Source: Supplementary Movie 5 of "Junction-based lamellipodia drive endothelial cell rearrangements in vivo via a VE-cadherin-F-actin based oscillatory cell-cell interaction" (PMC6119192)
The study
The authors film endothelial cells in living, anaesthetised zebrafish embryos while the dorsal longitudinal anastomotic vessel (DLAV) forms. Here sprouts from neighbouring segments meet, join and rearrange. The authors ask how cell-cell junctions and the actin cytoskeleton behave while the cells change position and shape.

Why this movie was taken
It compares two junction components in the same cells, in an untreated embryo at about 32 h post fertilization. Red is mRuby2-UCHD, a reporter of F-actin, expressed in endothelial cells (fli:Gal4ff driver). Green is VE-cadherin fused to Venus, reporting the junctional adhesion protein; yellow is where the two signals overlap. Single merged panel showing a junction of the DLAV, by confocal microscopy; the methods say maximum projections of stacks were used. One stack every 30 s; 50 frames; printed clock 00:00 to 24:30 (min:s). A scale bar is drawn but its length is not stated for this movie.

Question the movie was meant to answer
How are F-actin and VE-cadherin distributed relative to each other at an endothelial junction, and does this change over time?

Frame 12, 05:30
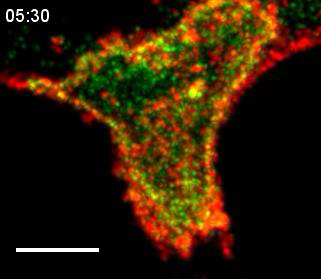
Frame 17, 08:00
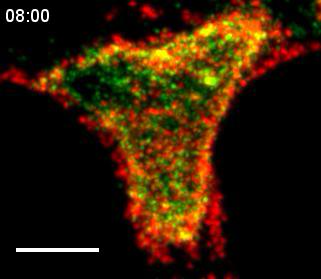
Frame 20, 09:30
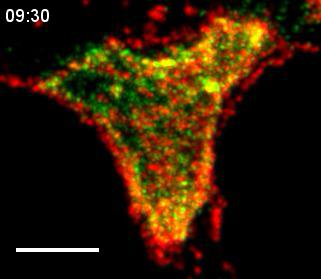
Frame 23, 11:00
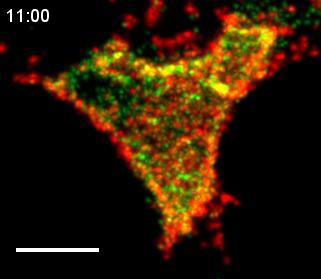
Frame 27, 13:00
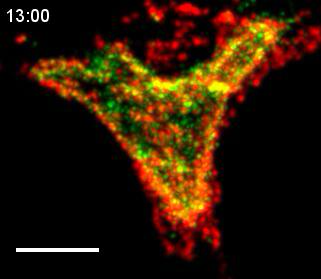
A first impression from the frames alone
Repeated actin protrusion switches from being followed by VE-cadherin to being ignored by it. Seen: VE-cadherin enters the apron around 02:30-08:00. Later actin aprons (about 12:30-13:00, 17:30, and 20:00-24:00) reach as far or farther, yet hold almost no cadherin while the adhesion front withdraws and recovers only slightly. Established: lamellipodia that overlap a neighbour can lay down VE-cadherin plaques in cultured endothelium. Inference: the same site seems to change from productive to idle protrusion, as if the partner membrane beneath had withdrawn, adhesion capture were switched off, or tension exceeded the strength of new contacts. Actin advance would then be permissive, with another condition deciding whether junction forms. The repeats may also form an assembly-disassembly cycle lasting minutes, but there are too few to claim a period.

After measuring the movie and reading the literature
Adhesion zone retreats, leaving actin behind
At one end of one contact between blood-vessel cells in one fish embryo, the zone holding the adhesion protein grew out, pulled back and partly returned; the actin left behind without adhesion protein may be just the single cell underneath, though this was not tested.

Two limits come first. The two cells are not labelled separately and only a projection exists, so which cell owns the actin cannot be tested here. And this is one junction pole in one movie: none of the five other movies opened pairs F-actin with VE-cadherin.

Where two endothelial cells adhere, VE-cadherin marks the contact. At its stalk end that contact spread about 22 px down the stalk, held until about 10 min, withdrew about 55 px by 19 min, and then re-advanced about 19 px. The stalk outline did not follow, and cadherin inside the contact stayed bright, so drift and bleaching do not explain the retreat. Actin remained in the stalk with almost no cadherin (green 3-9 in a band where it had been 46-60). This part of the first reader's account is right.

The proposed switch from followed to ignored actin is not supported. Both cadherin advances, 2 of 2, come with or after raised actin, and the late one is nearly as large as the early one. It looks small only against the retreat. Three separate late aprons are not resolved; the red signal dips and then rises to one broad plateau.

My preferred account is that an overlap zone grew over the neighbouring cell and withdrew, uncovering a single-cell stretch of vessel where no cadherin contact is expected. For it: until frame 32 red drops at the cadherin edge to 0.29-0.56 of the inside value, and a bright red front tracks cadherin out and back until frame 33. In culture, cadherin contacts form only where cells overlap, and Movie 3 shows stretches of vessel with actin but no junction. Against it: in frames 39-50 the ratio rises to 0.59-1.06, so some late actin is probably protrusive; the fronts decouple after frame 33; and the dim layer in frames 1-3 holds faint green, while the source's own drawing treats it as leading actin. The close tracking value of r = 0.95 is inflated by its search window. I put this account at 0.6.

The source paper shows this site in Fig. 5b only for 0-420 s, the growth phase, and says cadherin follows actin in 11 movies. Its dorsal aorta kymograph includes backward movement. The nearest paper opened, from the same laboratory, reports junction loops retracting in wild-type DLAV. What remains new is one two-colour example at a stalk pole, of modest interest. Differently coloured cells and full stacks would decide who owns the late actin.

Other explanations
1. Uncoupling, the first reader's view: late protrusion over the same partner fails to recruit cadherin. For: outside red about 100 with green 4-6 in frames 34-44. Against: green re-advances 19 px in frames 39-44, close to the early 22 px. As a lasting switch 0.1; as a delay of a few minutes between red rise (frames 34-38) and green advance (39-44) it remains open.
2. The late actin is an active protrusion of the underlying cell or against matrix. For: filopodium-like extensions in frames 35-41 and the late brightening. About 0.2; it can hold together with the best explanation.
3. Focus, depth, display scaling or drift. Against: stalk outline stays, green inside the front stays bright. A depth change of one layer cannot be excluded in a projection. About 0.1.
4. A regular cycle lasting minutes: one out-and-back plus part of another; cannot be tested.

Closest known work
Nearest: PMC11564304 (opened, passages; Yin 2024, same laboratory). Wild-type DLAV junction loops retract with local Myl9a and Heg1 enrichment, and oscillating contraction removes excess cell-cell interface. Same: junction retraction and loss of interface in the DLAV. Left as new: a stalk pole of a junction, with cadherin and F-actin followed together through retreat and re-advance, n = 1.
PMC6119192 (source, opened): same movie, growth phase only.
PMC5738342 (opened, passages; HUVEC): JAIL overlap the neighbour, lay down VE-cadherin plaques, then retract. Differs: culture, and plaques cluster into the contact.
PMC7815704 (opened, passages): review; cadherin interacts only in the overlap.
PMC8380458 (opened, passages): rasip1 mutants; collapsed rings and retracting stalk cells; loosely similar.

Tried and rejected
Lagged correlation of front movement: the value rises steadily to 0.57 at green 5 frames after red, the end of the range tested, and 0.24 at zero lag. Taken at face value it favours red leading green; rejected as evidence because bright side rails break the red front after frame 33. Pole kymographs of Movies 2 and 3: unusable, spoiled by printed arrows and vessel movement. Periodicity: too few cycles. Micrometre scale: bar unlabelled. Drift and bleaching: rejected as the cause.

